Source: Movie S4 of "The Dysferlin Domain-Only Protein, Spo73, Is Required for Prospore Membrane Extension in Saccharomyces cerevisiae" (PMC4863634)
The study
The authors study how prospore membranes form in Saccharomyces cerevisiae. These are new double membranes made inside a diploid cell during meiosis II, which later become the plasma membranes of the spores. They compare wild-type cells with gene-deletion mutants.

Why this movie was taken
It is the wild-type reference (strain AN120, fast-sporulating SK1 background) for a time-lapse comparison with a deletion mutant, shown in a separate movie. Green is GFP-Spo20(51-91), a lipid-binding domain used as the prospore membrane marker; red is Htb2-mCherry, a tagged histone 2B used as the nuclear marker. Single panel, two colours merged. Cells were put through sporulation for 6.5 h before filming, then held at 28°C. Each frame is a projection of a z-stack; frames are 2 min apart and the printed number is minutes from the start of observation (0 to 104). Title text covers part of the opening image. No scale bar is visible in the supplied frames.

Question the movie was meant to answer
How do the prospore membranes change over time, and where are the nuclei relative to them?

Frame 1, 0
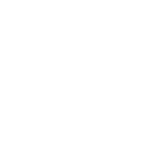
This diploid yeast cell is packaging its meiotic products into spores. From other work, the nuclear envelope stays intact through meiosis II, and the cytoplasmic face of each of the four spindle pole bodies becomes a docking platform where secretory vesicles fuse into a flattened double-membrane sac. Each prospore membrane then grows around the nearby nuclear lobe, guided by a protein coat at its open rim, and closes to enclose one haploid nucleus plus some cytoplasm. The membrane layer next to the nucleus becomes the spore plasma membrane, and spore wall is built between the two layers. GFP-Spo20(51-91) binds acidic lipids, chiefly phosphatidic acid, so it reports where this membrane is; Htb2-mCherry marks chromatin. The movie sets the wild-type timing, shape and nuclear capture against which a mutant can be judged.

The cell has just begun making these membranes. The marker sits in three compact spots with no resolved cups or tubes, at the edges of a dim, elongated chromatin mass: two near one end, one at the other. That fits initiation at spindle poles in early meiosis II, before the chromatin has separated into distinct masses. A fourth site is probably overlapped in projection or hidden by the title. The strong histone signal at the lower corner probably belongs to a neighbouring cell.

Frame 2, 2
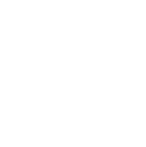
The prospore membranes are growing beyond their initiation sites, probably as more secretory vesicles fuse at the spindle pole bodies. At the end with two sites, the compact outermost spot has broadened within 2 min into a curved patch whose concave side faces the chromatin. This is what a flat sac would look like as it starts to bend into a cup around a nuclear lobe, although a slight rotation of the cell could also expose more of it. Its neighbour has widened too and overlaps the histone signal, so it may lie above or below the chromatin. The lone site at the opposite end is a bright, rounded patch, but the title covered it before, so its growth cannot be judged.

Htb2-mCherry still marks one continuous mass between the two ends, so membrane assembly is under way before separate chromatin masses can be resolved. With the title gone, no hidden fourth site appears; the lone patch may be two membranes overlapping in projection.

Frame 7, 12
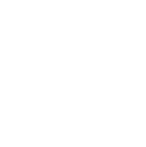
The prospore membranes are expanding into cups while the nucleus lengthens between them, probably as the meiosis II spindles elongate and carry the poles and their attached membranes apart. After clock 4 the two membrane groups separate, mostly by clock 8 and then more slowly, ending about a quarter farther apart than at clock 2. The Htb2-mCherry mass stretches with them and by clock 12 tapers toward the lone membrane. This fits chromatin being drawn poleward in anaphase II, although some tilting of the cell could add to the apparent stretch, especially in the quick early step.

The lone membrane has become a larger, rounded profile with a slightly dimmer centre, as expected of a small cup seen in projection. Its marker is also dimmer, perhaps because the probe is spread over more membrane, or through bleaching. At the opposite end, the two membranes now overlap in a broad cap and can no longer be told apart. Most chromatin still lies between the membranes, so growth is running ahead of visible nuclear capture. A fourth membrane remains unresolved.

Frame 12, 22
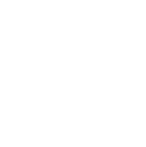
The prospore membranes are growing around the nuclear lobes, and chromatin is starting to overlap the space they enclose. The lone membrane has widened from a small cup into a ring-like profile whose dim centre now contains weak Htb2-mCherry signal. That fits a nuclear lobe entering it, though in projection the chromatin could lie above or below. At the opposite pole, the merged cap has become a rounded pair crossed by a bright bar at clock 22, probably where two expanding membranes abut and their marker adds up.

The poles pause until about clock 16 and then move apart again, ending roughly 7% farther apart than at clock 12, so spindle elongation is probably still under way. The chromatin between them thins and dims, but its total signal in the cell hardly changes while the share at the lone-membrane end nearly doubles. The dimming therefore reflects chromatin spreading along the axis and moving toward that pole, and bleaching contributes little. From clock 18, some chromatin also lies beside the lone membrane, apparently outside it, perhaps a sister lobe without its own membrane. The faint marker spot nearby persists without growing; it could be a stalled fourth membrane or a vesicle cluster. My earlier suggestion of two membranes overlapping there now looks less likely.

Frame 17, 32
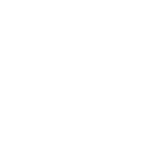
The nucleus is completing its division: chromatin has withdrawn from the middle of the cell and gathered into compact masses overlapping the prospore membranes. The poles move a further 8% or so apart by clock 26 and then stop, so spindle elongation probably ends here. The Htb2-mCherry bridge thins through clock 26 and is essentially gone by clock 30, leaving one mass at the lone membrane and two at the paired end, on either side of the bright membrane bar. This supports reading the bar as two abutting membranes, each with its own nucleus. The gathered chromatin brightens as it compacts.

From clock 28, the paired membranes also extend toward the cell centre while their chromatin stays near the pole, probably because the spindle poles still anchor it there as the open rims advance.

The chromatin outside the lone membrane gradually merges with its mass in projection, so a fourth nucleus may be hidden there. By clock 32 a faint strand reaches from this membrane toward the small spot, which may be part of its growing edge rather than a stalled fourth membrane. Closure cannot be judged.

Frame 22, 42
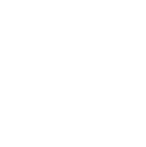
The cell is probably leaving anaphase II: the two poles stop being held apart while the prospore membranes keep extending. The lone membrane stays nearly still until about clock 36, then shifts toward the pair, ending roughly a fifth closer. Spindle disassembly would release it this way, though tilting of the cell could also shorten the projected distance.

The paired membranes lengthen toward the cell centre, with the bright bar between them, while their two nuclei stay near the outer end. The lone membrane also enlarges on its centre-facing side, leaving its chromatin off-centre. The small spot and strand there give way to this expanding edge, so they were more likely part of it than a stalled fourth membrane.

From clock 36, Htb2-mCherry emerges beyond the lone membrane's rim and changes sides by clock 42. This supports a fourth nucleus, or a nuclear lobe, outside that membrane, with no clear rim of its own. It may be left uncaptured, as can happen even in wild type.

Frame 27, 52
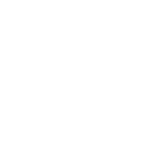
The paired prospore membranes keep extending toward the cell centre. Over this interval their joint outline lengthens by about a tenth and hardly widens, and their nuclei remain near the outer end, so the added volume is mostly cytoplasm. The shared bar bends from nearly straight to arched and becomes more diffuse, which fits two growing compartments pressed together, although a change in viewing angle could also bend it. Nothing here shows the pair rounding up yet.

The lone membrane stretches toward the pair through clock 48, then looks shorter and rounder by clock 50. In other work, prospore membranes round up and close at the end of meiosis II (PMC10890087), but this profile is too blurred to show closure, and turning of the membrane toward the viewer could mimic it. It drifts slightly closer to the pair, a slower continuation of the earlier approach.

At this end the two chromatin masses are resolved side by side at clocks 44–48, then overlap again in projection as their centres come about a fifth closer by clock 52. The second mass moves along the rim to the centre-facing edge, still partly beyond the membrane signal and with no rim of its own. This strengthens the case for an unpackaged fourth nucleus, though a membrane overlapping in projection is not excluded.

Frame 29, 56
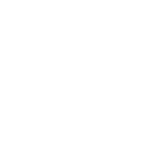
The two nuclei at the lone-membrane end come apart again in view. At clock 52 their chromatin overlaps in one elongated mass; it begins to resolve at clock 54, and by clock 56 a compact mass sits inside the rounded membrane while the other lies at its centre-facing edge, with a weak gap between. Their spacing only returns to what it was at clock 48, and each moves a little away from the other. The change therefore fits two nuclei that were already separate being seen from a slightly different angle, and does not by itself show that one is held in the compartment and the other is free.

GFP-Spo20(51-91) signal now overlaps the inner part of the second mass, although its outer part still shows no clear rim. This could be the lone membrane's edge or a small fourth membrane, so my case for an unpackaged nucleus is weaker.

The paired membranes barely change in size. Their shared bar straightens at clock 54 and arches again by clock 56, so its curvature is poor evidence of swelling. Closure remains unresolved.

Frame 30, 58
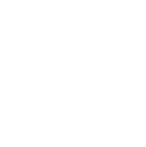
The spore compartments hold their arrangement over these 2 min. The whole field, neighbouring cell included, shifts together, so the apparent movement is stage or sample drift and not transport inside the cell. Relative to one another, the lone membrane and the pair keep their spacing, with no sign of further approach.

The two nuclei at the lone-membrane end remain distinguishable, which makes a one-frame tilt a less likely cause of their separation at clock 56. One chromatin mass stays inside the rounded membrane. The other stays at its centre-facing edge, with GFP-Spo20(51-91) overlapping its inner side but no clear rim around its outer side, so its packaging is still undecided.

In the pair, each nucleus still sits on its own side of the arched bar, near the outer end, with marker signal beyond the lower nucleus. This is consistent with two separate compartments, probably past rapid membrane growth, but the blurred outlines cannot show whether either has closed.

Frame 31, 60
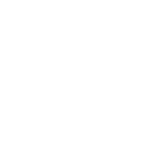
The lone prospore membrane keeps its rounded outline around one compact nucleus. Its GFP-Spo20(51-91) rim is easier to see on the outer side, while on the centre-facing side the outline is slightly pointed and runs across the inner part of the second chromatin mass. Its size has barely changed, so the clearer rim may come from slightly better focus and not from new growth. A round profile could mean a closed membrane, but an elongated cup seen end-on would look much the same, so closure stays open.

The centre of the second nucleus still lies just inside the edge of the marker signal in projection, and only its outer part projects beyond it, without a resolved rim. It may overlap the lone membrane from above or below, sit in its mouth, or have a small, poorly resolved fourth membrane.

The paired compartments keep their two nuclei on opposite sides of the shared bar. Small changes in the bar's shape are within its earlier frame-to-frame variation, and the field-wide shift is again drift.

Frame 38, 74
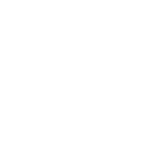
The second nucleus at the lone-membrane end emerges from behind that membrane's outline and now lies against its outer face. The two nuclei here end about a third farther apart, while the membrane itself keeps almost the same size, and the marker overlap on the second nucleus shrinks to the contact edge. The overlap was therefore mostly the lone membrane's own rim, so my suggestion of a small fourth membrane is weaker; an unpackaged nucleus now fits best. Rotation could account for much of the separation.

The GFP-Spo20(51-91) rim of the lone membrane blurs around clock 68, then reads as a nearly complete ring from clock 70 to 74, brightest on the side facing the second nucleus. This puts one nucleus inside it, but does not show closure.

The paired compartments keep their elongated shape, shared bar and two outer-end nuclei, and lengthen very little. Growth has largely ended, but they have not rounded up. In another wild-type cell filmed for this study, the membranes likewise stayed elongated for tens of minutes, so this cell has probably not reached the rounding stage that accompanies closure.

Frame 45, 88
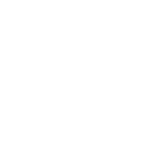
The prospore membranes hold a stable, still elongated arrangement: three nuclei lie within membrane outlines and one sits outside. Over these 14 min the three membranes barely change in size, and the shift of the whole field is drift, so rapid membrane growth has ended. The pair remains a lengthened outline with a shared bar, as expected of membranes that have finished extending but have not rounded up. Whether the cell is waiting for the protein coat at the open rims to be removed, which in other work precedes rounding and closure (PMC10890087), these markers cannot show.

The second nucleus at the lone-membrane end moves roughly a tenth farther from the enclosed one, touching the rim only at its edge and still showing no rim of its own. That strengthens the case for an unpackaged nucleus. In other work, nuclei that fail to be packaged are destroyed when the mother cell's vacuole lyses after the gametes have formed (PMC6711709); here its Htb2-mCherry signal keeps pace with that of the enclosed nucleus and stays compact, so there is no sign of that yet.

The lone membrane looks slightly oval and blurrier from clock 84, and the pair's shared bar looks narrower, probably through small changes in tilt or focus. Each paired nucleus keeps its own side.

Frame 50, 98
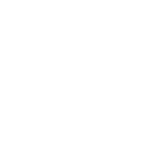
The paired prospore membranes are probably rounding up, the step that in other work accompanies closure of the membrane around each spore (PMC10890087). Through clock 94 almost nothing changes, and by clock 96 the pair has broadened by about a tenth. Within the next 2 min the upper member becomes a rounder lobe, the straight shared bar spreads into a diffuse band, the paired nuclei appear about 40% farther apart, and the lone membrane lies about a fifth closer to the pair. Elongated membranes drawing in along their length and widening would do all this at once without new membrane. Another wild-type cell in this study behaves the same way: its four elongated membranes become a compact cluster of spheres between two successive frames. A roll of the cell or some collapse of the surrounding cytoplasm could add to the change.

Each paired nucleus still has its own side, which strengthens the case for two separate compartments. The lone membrane, already round in outline, changes little in size and again encloses one nucleus. The second nucleus stays outside against it, about as far from the enclosed one as at clock 88 and as bright as before, so no destruction is evident.

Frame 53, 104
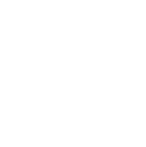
The prospore membranes have become separate, rounded spore compartments. Within the first 2 min the lower compartment of the pair emerges as a distinct sphere and its nucleus swings toward the cell interior, while the upper nucleus barely moves. By clock 102 all three profiles are round and of similar size. The two elongated paired membranes have therefore rounded within about 6 min of clock 96, and the lower one has also pivoted. Rounding of this kind fits closure, though projection cannot show the closure itself.

The lone compartment also drifts about a tenth closer to the pair, making a compact three-lobed group, like the cluster that forms at this stage in the other wild-type cell of this study. Collapse of the mother cell around its spores could draw them together, but its boundary is unlabelled. GFP-Spo20(51-91) signal brightens by about half over the lone compartment, and the diffuse signal around the group rises too, while the Htb2-mCherry background does not. More probe, a change of focus or a changing cytoplasm could explain this. An intense patch persists along the lower compartment's inward edge, perhaps a membrane fold or a face seen edge-on.

Three nuclei appear packaged. The fourth remains beside the lone compartment with no loss of histone signal, with marker again overlapping its inner side but no complete rim, so it is probably uncaptured.

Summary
During meiosis II, prospore membranes start as flattened vesicle-derived sacs at the spindle pole bodies, grow around nuclear lobes and then round up and close to make spores (known from other work). This cell showed three membrane sites from clock 0, two at one pole and one at the other, beside one chromatin mass.

By clock 12–22 the sites had grown into cup- or ring-like profiles while the nucleus stretched, fitting anaphase II. The poles moved apart until about clock 26, and the chromatin bridge was gone by about clock 30, leaving masses at both poles. The paired membranes then extended toward the cell centre while their nuclei stayed near the pole. From about clock 36 the poles drew closer, probably after spindle disassembly.

Extension slowed after about clock 56, and the pair then stayed elongated and nearly constant in size through clock 94. The lone membrane looked round around one nucleus, with a second outside. Between clock 96 and 102 the paired membranes turned into spheres, and by clock 104 three rounded compartments sat close together, each apparently holding one nucleus.

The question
The movie answers partly. The membranes change from compact spots (clock 0) to small cups or rings (clock 22), then to elongated paired profiles and a round-looking lone one (clocks 56 to 94), and finally, in an abrupt rounding step, to three spheres (clocks 96 to 104). Another wild-type cell of this study shows the same sequence, with an equally abrupt rounding of four membranes at its clock 86–88, so the step is probably part of normal development and not a chance roll of this cell.

The nuclear chromatin first lies between the membranes and enters their outlines by about clock 22–32. Clock 104 best shows three nuclei within separate membranes. The fourth lies against the lone compartment without a complete rim, most clearly at clocks 74–88.

Projection and blur leave capture, closure and a possible thin fourth membrane unproven. Two cells cannot establish wild-type variability.

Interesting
1. One nucleus probably stays unpackaged, and only three clear membrane sites were ever seen. In other work, yeast adjusts spore number to its carbon supply by modifying fewer spindle pole bodies, which gives fewer membranes (PMC10890087), so this cell may be making a three-spored ascus; a small stalled membrane is the alternative. Confidence is moderate. Labelling spindle pole bodies and their outer plaque (Spc42, Mpc54), with z-sections across many cells and different acetate levels, would tell; later imaging could follow that nucleus's fate.

2. The paired nuclei stay near the outer ends while their membranes extend inward. A lasting link to the spindle pole body could hold them there. I am fairly sure of the position, not the cause. Imaging the pole bodies together with a rim marker such as Don1, then disrupting microtubules after anaphase, would test it.

3. The pair stays elongated for about 40 min and then rounds within about 6 min, as the group compacts and its GFP signal brightens. Removal of the rim coat and closure could trigger the rounding; collapse of the mother cytoplasm could add the compaction. I am fairly confident of the rounding and unsure of its trigger and of the brightening. Three-dimensional imaging with Don1 at the rim and markers for the mother-cell outline and vacuole, plus photobleaching of cytosol to test closure, would separate these.

